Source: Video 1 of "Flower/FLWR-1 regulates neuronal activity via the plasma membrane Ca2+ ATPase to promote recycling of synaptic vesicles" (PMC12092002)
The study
The authors ask what FLWR-1, a predicted four-transmembrane protein, does in neurotransmission and synaptic vesicle recycling at the worm neuromuscular junction, using mutants, optogenetics, imaging, electrophysiology and electron microscopy.

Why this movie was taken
It belongs to the part describing where FLWR-1 is found inside cells. A worm co-expresses GFP::FLWR-1 (flwr-1 promoter; green) and mCherry::SNB-1 (snb-1 promoter), synaptobrevin, a known synaptic vesicle marker (apparently shown in magenta, so overlap would look white). The related figure shows sublateral nerve cords and commissures, the latter running between ventral and dorsal nerve cords; the bright horizontal line is probably a sublateral cord and the faint steep line a commissure, but the frames carry no labels. Worms were immobilised on agarose pads. Single two-colour panel, 100 frames; frame interval and exact strain background are not stated. Scale bar 2 µm according to the caption.

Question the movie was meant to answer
How are the two tagged proteins distributed in these processes over time, and how do their signals relate to each other?

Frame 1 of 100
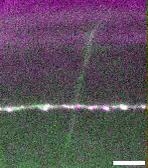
Neurons in this immobilised worm carry synaptic proteins along thin axons from the cell body to release sites. Synaptobrevin (SNB-1) is the vesicle SNARE that drives transmitter release. In worm axons, kinesin-3 UNC-104 is known to haul vesicle precursors carrying it to en passant boutons, where vesicles cluster, fuse and are retrieved by endocytosis. FLWR-1 is a predicted four-transmembrane protein whose fly homologue has been linked to vesicle recycling, so the movie asks whether it resides on, and travels with, SNB-1-bearing membranes.

At the start, the probable sublateral cord holds both proteins in a string of bright swellings, probably vesicle-rich boutons. Most swellings contain both markers, but a few are richer in SNB-1, and some stretches between them are relatively richer in FLWR-1, which could reflect plasma membrane or other compartments. Overlap at this resolution cannot prove that both sit on the same vesicle. The probable commissure crossing the cord is far dimmer and lacks large clusters, as expected of an axon shaft that mainly conducts cargo. It carries faint FLWR-1 with some SNB-1, plus slightly brighter FLWR-1 patches on either side of the cord that may be carriers. Whether any move cannot be judged from one frame, and the diffuse haze is probably out-of-focus tissue or autofluorescence.

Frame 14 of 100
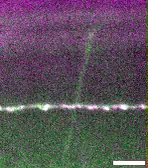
The boutons keep their vesicle pools in place: the main swellings of the probable sublateral cord hold their positions and spacing, with FLWR-1 and SNB-1 still largely together. Stationary clusters fit vesicles retained at en passant release sites, where active-zone scaffolds and vesicle-vesicle interactions are known to hold them. Individual vesicles could still enter, leave or recycle within such a cluster without changing its outline. The SNB-1 bias in swellings near the commissure crossing looks weaker now, but this could be noise, slight focus change or mCherry bleaching, so it does not show FLWR-1 recruitment.

The probable commissure keeps a faint, nearly continuous FLWR-1 signal, consistent with protein in the axonal membrane or in many unresolved carriers. The patches I suggested might be carriers do not persist as trackable spots, and the speck now on the commissure's upper stretch has no clear path leading to it. Directed transport is therefore not demonstrated over this interval.

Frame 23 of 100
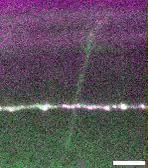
The main boutons still hold their vesicle pools, but a little cargo probably moves between two of them. From about frame 14 a faint signal carrying both FLWR-1 and SNB-1 creeps out of the side of one swelling into the dim stretch leading to the next, toward the commissure crossing, at roughly 0.06 µm per frame; by frames 21 to 23 that gap is visibly filled. This could be a small vesicle packet exchanged between boutons, though it is close to the noise and I cannot see whether it leaves either pool smaller. Otherwise FLWR-1 and SNB-1 stay together in the same swellings. Several swellings near the commissure crossing are SNB-1-biased again, so the weakening I noted earlier was probably fluctuation. A small FLWR-1-rich spot beside the crossing has no traceable path.

In the probable commissure, the FLWR-1-biased upper stretch stays at the same place instead of travelling. This suggests a stationary compartment or membrane patch more than a moving carrier, although a band of FLWR-1-channel haze at the same level could exaggerate it. Elsewhere along this axon, brightness varies without a consistent direction, so transport there remains unproven.

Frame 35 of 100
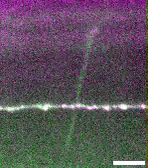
The commissure now receives what looks like a moving cargo, while the main boutons of the cord keep their pools. An SNB-1-biased spot can be followed from beyond the upper bend at frame 33, round the bend at frame 34, to just short of the straight stretch at frame 35, about half a micrometre in two steps and all toward the cord. It is only slightly brighter than the noise and the haze there, but it brightens at each step, so it could be a vesicle precursor entering the focal plane. More steps are needed to call this directed transport.

FLWR-1 and SNB-1 stay together in the cord's swellings, with no cluster splitting or emptying. A faint streak, clearest in FLWR-1, seems to pass along the cord through the crossing region between frames 24 and 34, at about 0.2 µm per frame and in the same direction as the faint packet I saw before; it may be a dim carrier. The SNB-1 bias near the crossing softens slightly, which may be noise or focus.

The commissure still carries FLWR-1 along most of its length, as expected for axonal membrane or many small carriers blurred together. Its FLWR-1-biased upper stretch neither moves nor clearly changes, and the haze beside it may create much of that contrast.

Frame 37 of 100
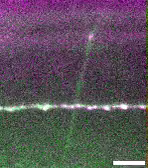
The probable commissure now shows a convincing case of cargo transport. The SNB-1-biased spot at its upper bend becomes more compact and brighter, then shifts along the axon toward the cord in two further steps, about 0.4 µm in all, with the second step shorter. It has now moved the same way in four successive steps since frame 33. The cord's swellings stay still, so the whole worm sliding would not explain this. The spot is probably a vesicle precursor or a small cluster of vesicles pulled along microtubules. UNC-104 or dynein could be the motor, since the cell body's direction is unknown. The shorter last step may be a pause, but that is too early to tell.

The spot's pale core reports FLWR-1 as well as SNB-1: the FLWR-1 signal there rises clearly above the level the same piece of axon had before, so the carrier probably brings some FLWR-1 with it. The boutons of the cord keep both proteins in place as before.

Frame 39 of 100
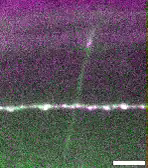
The commissure's cargo keeps travelling toward the cord, which strengthens the case for directed transport. The SNB-1-rich spot advances along the axon in two more steps of similar length, a little under 0.5 µm in total, without reversing, while the cord's boutons stay put. Diffusion would be unlikely to carry it in one direction for so many successive steps, so a motor is probably pulling a vesicle precursor or vesicle cluster along microtubules. The slowing I noted at frame 37 did not become a pause.

FLWR-1 moves with it. Above the axon's standing signal, extra FLWR-1 appears at each new position of the cargo, level with SNB-1 or slightly behind it. A small lag behind the moving SNB-1 would arise if the FLWR-1 channel is exposed a little before the SNB-1 channel. The FLWR-1-rich stretch just ahead of the cargo is not a second carrier: it lies where the axon and the haze beside it have been FLWR-1-biased since early in the movie, and it does not advance.

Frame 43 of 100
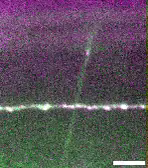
The commissure's cargo continues toward the cord without reversing, but more slowly: it covers about 0.6 µm in four steps, against a little under 0.5 µm in the previous two. Sustained one-way movement still favours a motor pulling a vesicle precursor or vesicle cluster along microtubules. The slowing could reflect fewer engaged motors, opposing motors or local crowding, and these frames cannot separate them. The cord's boutons keep their positions and both markers, so the worm is not sliding.

The moving spot becomes compact, with a pale core where SNB-1 and FLWR-1 overlap at every successive position. The FLWR-1 excess over the axon's own signal moves on as the cargo moves and does not remain at places it has left, so the axon's standing FLWR-1 cannot produce it. The faint FLWR-1-rich fringe lies behind the SNB-1 and narrows as the steps shorten, which is what a short delay between the two exposures would give. Shared transport is now the best reading.

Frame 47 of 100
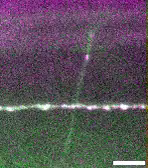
The commissure's cargo slows further, moving toward the cord by only about 0.3 µm in four steps, compared with about 0.6 µm in the previous four. It advances slightly, barely moves for one step, then advances again without a clear reversal. This fits a motor-driven vesicle precursor or vesicle cluster close to a pause, perhaps with fewer motors engaged, opposing motors pulling back or an obstacle on the track. The cord's boutons keep both markers in place, so the deceleration belongs to the cargo.

The compact carrier stays bright, with no sign of it breaking up or unloading. FLWR-1 and SNB-1 now coincide along the axon almost exactly, and FLWR-1 at the carrier is roughly twice the axon's standing level, so the axon alone does not explain it. The near-perfect overlap at this slow speed, after a small lag when the cargo was faster, fits one carrier imaged with a short delay between channels. FLWR-1 signal also persists in the axon behind the cargo, supporting a separate axonal pool. A faint SNB-1-biased speck now lies near the upper bend; it could be a second carrier, but has no traceable path.

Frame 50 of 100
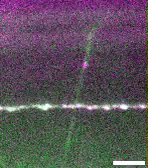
The commissure's cargo resumes faster transport toward the cord, so the slowdown at frame 47 was temporary rather than an arrest or unloading. It moves less than 0.1 µm in the first step, then about 0.2 µm and slightly more in the third. That totals about 0.5 µm in three steps, against 0.3 µm in the previous four. Stop-and-go, one-way movement is typical of motor-driven vesicle precursors in other axons, and could mean that motors re-engaged, opposing motors released or an obstacle was passed. The cord's boutons hold their positions and both markers.

The carrier remains compact. Its front is now strongly SNB-1-biased, with the FLWR-1 trailing by somewhat under 0.2 µm after the longest step, whereas the two overlapped while it crept. An offset that opens as the cargo speeds up points to FLWR-1 on the same carrier, exposed slightly earlier than SNB-1, and not to sorting of the proteins to opposite ends. The speck near the upper bend does not persist as a trackable spot, which weakens my suggestion of a second carrier.

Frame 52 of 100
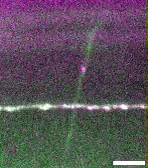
The commissure's cargo keeps moving toward the cord, covering about 0.3 µm in two steps, the second shorter. It is slower than during the last two steps but shows no new pause or reversal, so the motors pulling this probable vesicle precursor or vesicle cluster seem to have stayed engaged after the slowdown at frame 47. It still has roughly 2.4 µm to go, and whether it will stop there is unknown. The cord's boutons retain both markers in place.

The carrier's pale core persists as it moves, and as the steps shorten FLWR-1 closes up on SNB-1 again, strengthening the case that both travel on one carrier. The pale part also sits slightly to one side of the SNB-1-rich part, across the axon, by about 0.05 µm. A similar sideways offset accompanied the cargo in most earlier frames, so it is probably a fixed channel misalignment and says nothing about the carrier's structure. Farther behind, a FLWR-1-rich patch stays at nearly the same place while the cargo moves away, supporting a separate axonal pool, perhaps in plasma membrane. A FLWR-1 speck ahead appears only briefly and cannot be called a carrier.

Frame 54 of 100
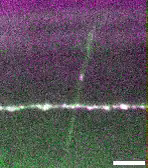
The commissure's cargo keeps moving toward the cord, about 0.5 µm in two steps and somewhat faster than in the previous two. Its SNB-1-rich part advances by roughly 0.3 µm and then 0.2 µm without reversing, so the motors probably remain engaged on this vesicle precursor or vesicle cluster. Nearly 2 µm remain to the cord, whose boutons keep both markers in place.

FLWR-1 trails SNB-1 by nearly 0.2 µm after the longer step, between the cargo's old and new positions, then largely overlaps it again after the shorter step. This repeats what happened at frames 47 to 50, so the two proteins are best read as passengers on one carrier imaged with a short delay between channels.

Farther behind, the axon's FLWR-1-rich patch stays put. That supports a separate axonal pool, but a haze band at the same level makes it weaker evidence than I suggested at frame 52.

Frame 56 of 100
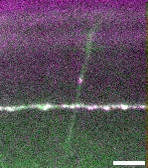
The commissure's cargo slows again but keeps moving toward the cord, covering about 0.2 µm in two similar short steps, compared with about 0.5 µm in the previous two. The motors are therefore probably still engaged on this vesicle precursor or vesicle cluster, but working against more load, opposing motors or a local obstacle. The carrier stays compact about 1.7 µm from the cord, whose boutons keep both markers in place. Since it sped up after the similar slowdown at frame 47, this one need not mean that it is stopping.

FLWR-1 overlaps SNB-1 almost completely after the first step, then sits up to 0.1 µm toward the carrier's rear after the second, slightly longer one. Both offsets are smaller than those after the long steps before frame 54, as a short delay between channels predicts, with noise enough to explain the difference between these two. Shared transport remains the best reading. Faint FLWR-1 also continues ahead of and behind the carrier, consistent with a separate axonal pool.

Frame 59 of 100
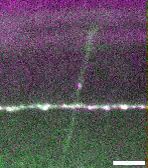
The commissure's cargo is slowing toward a possible pause. It covers only about 0.3 µm toward the cord over three progressively shorter steps, roughly 0.2 µm, then 0.1 µm, then less than 0.1 µm. The motors probably still hold this vesicle precursor or vesicle cluster, but opposing motors, fewer engaged motors or an obstacle may be holding it back. Having recovered from a similar slowdown at frame 47, it may do so again. It is still about 1.3 µm from the cord, whose boutons keep both markers in place, so this is not yet arrival or capture at a release site.

The carrier dims and spreads briefly at frame 58, then is compact again, so this was probably noise or focus rather than unloading. A pale part persists beside its SNB-1-rich body even as movement nearly stops. This supports FLWR-1 travelling with SNB-1, and suggests slight channel misalignment or noise rather than channel delay for the remaining offset. A FLWR-1 patch far along the axon beyond the cord brightens only briefly and is not a trackable carrier.

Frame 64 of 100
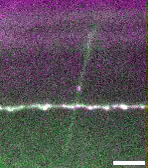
The commissure's cargo has now nearly paused, so the slowdown seen at frame 59 deepened instead of reversing. It creeps only about 0.15 to 0.2 µm toward the cord over five steps, little more than half the distance covered in the previous three, with no single step clearly larger than the measurement jitter. The cargo does not drift back or wander, so it is probably still held on its track. In other worm axons, synaptic vesicle precursors pause where a microtubule ends until they transfer to a neighbouring one, and rarely reverse there, which argues against a tug-of-war between motors (PMC7873188). That would fit this pause, but crowding or weakly engaged motors could also produce it. It stalls about 1.2 µm short of the cord, whose boutons keep both markers in place, so this is not delivery there.

The carrier remains compact, and its core is pale throughout. FLWR-1 sits on SNB-1 to within a fraction of its width while the cargo barely moves, when a channel delay cannot displace it, so both proteins are on the same slow carrier as far as this resolution can tell. Behind it, the axon's FLWR-1-biased upper stretch flickers but does not travel, consistent with a separate axonal pool, although nearby haze still contributes.

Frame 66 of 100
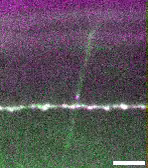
The commissure's cargo breaks out of its near-pause and runs toward the cord again, covering about 0.55 µm in two similar steps, compared with about 0.15 µm in the previous five. The stall at frame 64 was therefore reversible. The motors on this vesicle precursor or vesicle cluster probably re-engaged, overcame opposing motors or passed an obstacle. The cargo is now about 0.6 µm from the cord, whose boutons keep both markers in place, so arrival remains to be seen.

FLWR-1 overlapped SNB-1 while the cargo barely moved, but as it speeds up SNB-1 leads and FLWR-1 trails, first near the cargo's previous position. This fits shared transport imaged with a short delay between channels, although axonal FLWR-1 could add to the trailing signal. Beyond the cord, the commissure's FLWR-1 patches brighten without a traceable path, and green-channel haze there makes them doubtful carriers.

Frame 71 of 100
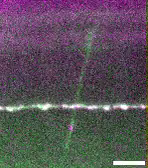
The commissure's cargo crosses the cord and keeps going, so the cord was not its destination. It barely moves for one step, advances about 0.3 µm to merge with the cord's bright signal at frame 68, and emerges beyond it one step later. It then runs along the commissure at roughly 0.5 µm per step, its fastest sustained movement so far. The cord's SNB-1 brightens at the crossing as the cargo passes and then falls back, so matching path and timing favour one vesicle precursor or vesicle cluster still pulled by engaged motors, without obvious capture. The commissure is therefore probably a separate axon passing the cord, whose main boutons do not shift. A faint signal, mainly FLWR-1, also seems to creep along the cord itself past the crossing during these frames; it is near the noise and could be another dim carrier.

FLWR-1 overlaps SNB-1 during the near-stop. During the fast run SNB-1 leads, and FLWR-1 trails it by about half of each step at frames 70 and 71. This is the largest offset so far at the highest speed, as expected for both proteins on one carrier imaged with a short delay between channels. Fainter FLWR-1 also lies along the axon both ahead and behind.

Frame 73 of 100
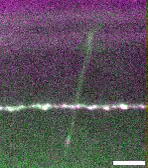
The commissure's cargo continues its run away from the cord, covering about 0.85 µm in two steps: roughly 0.5 µm, then slightly less. It is now about 2 µm past the cord, without pause or reversal, so its motors probably remain well engaged on this vesicle precursor or vesicle cluster. Passage to the far side further supports long-range axonal transport over delivery to the cord, whose boutons keep both markers in place.

SNB-1 clearly leads at frame 72, with a short FLWR-1 streak behind it. By frame 73 the carrier's front is pale, while FLWR-1 still trails near SNB-1's previous position. The streak advances with the cargo, which makes shared transport more convincing and fits a short delay between channels; axonal FLWR-1 may add to it. SNB-1 also looks dimmer, but the carrier may be leaving focus, since the axon fades just ahead, so this does not show unloading. The FLWR-1 patch ahead of the cargo at frame 71 does not persist as a trackable carrier.

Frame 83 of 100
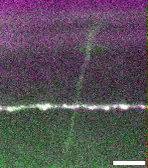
The commissure's cargo completes its visible journey by running to the edge of the imaged area. After frame 73 it slows to about 0.25 µm per step for two steps, then speeds up to 0.3 and 0.4 µm, and is nearly 3.5 µm past the cord at frame 77. It is only a faint speck at frame 78, about at the noise at the field's edge at frame 79, and gone by frame 80. The motors therefore probably kept pulling this vesicle precursor or vesicle cluster out of view. It dims over the last few steps where the axon itself fades, which suggests it was also leaving focus and not unloading. SNB-1 dominates the carrier to the end, with fainter FLWR-1 at or just behind it.

With the cargo gone, FLWR-1 remains faintly along the commissure on both sides of the cord. This pool does not depend on that carrier, and probably reflects axonal membrane or many unresolved vesicles. No second carrier is traceable there.

The main boutons keep both markers, but the cord is not entirely static. From about frame 73 a small stretch just beside the crossing gradually loses roughly a fifth of both signals, while the neighbouring swelling about 0.7 µm away gains, mostly in FLWR-1. Vesicles may have redistributed between the two, though a slight focus change could contribute.

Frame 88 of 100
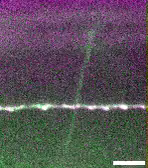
No new cargo moves through the commissure in this interval, and the main boutons of the cord keep both FLWR-1 and SNB-1 in place. The small stretch beside the crossing that was losing both markers stays dim and its neighbour stays brighter, so that redistribution was not a brief flicker. One traceable carrier in the commissure in 88 frames suggests that carriers bright enough to detect pass this stretch rarely, while smaller or dimmer ones could still move unseen.

What remains in the commissure is a faint, nearly continuous thread of signal on both sides of the cord, mostly FLWR-1-biased. It is as strong as it was before the carrier arrived, so it is not a trail left by that cargo. It fits FLWR-1 in the axonal plasma membrane or in many unresolved vesicles. One FLWR-1-rich patch beyond the cord brightens at frame 87 but is gone a frame later, and another, just short of the crossing, brightens from frame 86 without moving. Neither is a trackable carrier.

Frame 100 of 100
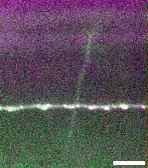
The neurons end the movie nearly as they began: the cord's main boutons hold their vesicle pools, with SNB-1 and FLWR-1 together in the same swellings, and no second carrier moves through the commissure. Even at the first carrier's fastest pace, a similarly bright one would have needed many frames to cross this stretch, so its absence is real. The small stretch beside the crossing is still dim and the swelling next to it still brighter. Swellings near the crossing are less SNB-1-biased than at the start; SNB-1 has declined slowly in the cord and in the surrounding haze alike, while FLWR-1 has not, so mCherry bleaching is the likely cause and not a change in the boutons.

The commissure's faint FLWR-1-biased thread persists on both sides of the cord, about twenty frames after the carrier left. Its patches flicker without travelling, as expected of axonal membrane or many unresolved vesicles.

Overall, FLWR-1 occupies vesicle-rich swellings, travelled with SNB-1 on one stop-and-go carrier, and also lies along the axon apart from it. The movie cannot show whether both proteins share individual vesicles, or what FLWR-1 does there.

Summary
Neurons make synaptic vesicle proteins in the cell body, move them along axonal microtubules with motors such as kinesin-3 UNC-104, and hold vesicles at en passant boutons. Here the probable sublateral cord keeps SNB-1 and FLWR-1 together in the same main swellings for all 100 frames. It is not wholly static: faint signals creep along it, all in one direction, around frames 14 to 25, 24 to 34 and 60 to 72, and from about frame 73 a small stretch beside the crossing dims in both markers while its neighbour brightens. These changes are small and the faint tracks are close to the noise, so exchange between boutons is likely but not proven.

The probable commissure does the clearest transporting. One SNB-1-rich carrier, probably a vesicle precursor or small vesicle cluster, comes round its upper bend from frame 33 and moves one way for roughly 8 to 9 µm. It slows at frame 47, speeds up by frame 50, nearly pauses between frames 59 and 64, then runs on at frame 66. It crosses the cord at frame 68 without evident capture, moves fastest from about frame 69 to 73, and reaches the edge of the field by frame 79, dimming as the axon leaves focus. The commissure then keeps a faint FLWR-1-biased thread, and no second bright carrier passes.

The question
The movie answers the question largely. FLWR-1 and SNB-1 are enriched together in the cord's swellings, stably from frame 1 to frame 100. FLWR-1 also travels with SNB-1 on the moving carrier: a FLWR-1 excess above the axon's own level accompanies it almost throughout its run. The two signals coincide when it creeps, as at frames 44–48 and 59–64, and FLWR-1 trails by about half a step when it runs, as at frames 50, 53 and 70–73. That pattern fits one carrier whose FLWR-1 channel is exposed slightly before its SNB-1 channel. FLWR-1 also lies along the commissure away from the carrier, equally before and after it passes, so the overlap is incomplete. The movie cannot show whether both proteins share individual vesicles, and one carrier cannot establish how often they move together.

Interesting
First, the carrier nearly stalls about 1 µm before the cord, then resumes and crosses, never clearly reversing. In other worm axons vesicle precursors pause at microtubule ends and rarely reverse there (PMC7873188), so a microtubule end is a good guess; crowding near the crossing is another. The slowing is clear, but its cause is unknown from one event. Many timed tracks, with microtubule ends marked and in unc-104 or dynein mutants, would test this.

Second, FLWR-1 persists along the commissure, weakly matched by SNB-1, about twenty frames after the carrier has left. In fly terminals, Flower moves from vesicles to the periactive membrane on release (PMC7748424), so plasma membrane is plausible here, as are endosomes or unresolved vesicles. I am fairly sure the pool exists, but not where it resides. Membrane and endosomal markers, with photobleaching recovery, could separate these.

Third, the carrier often looks more SNB-1-biased than the boutons. FLWR-1 might reach boutons partly by another route, such as axonal membrane followed by endocytosis. My confidence is low, because display scaling, clipped bright swellings and mCherry bleaching affect the ratio. Simultaneous two-channel imaging with calibrated ratios, and photobleaching boutons in unc-104 mutants, would test it.

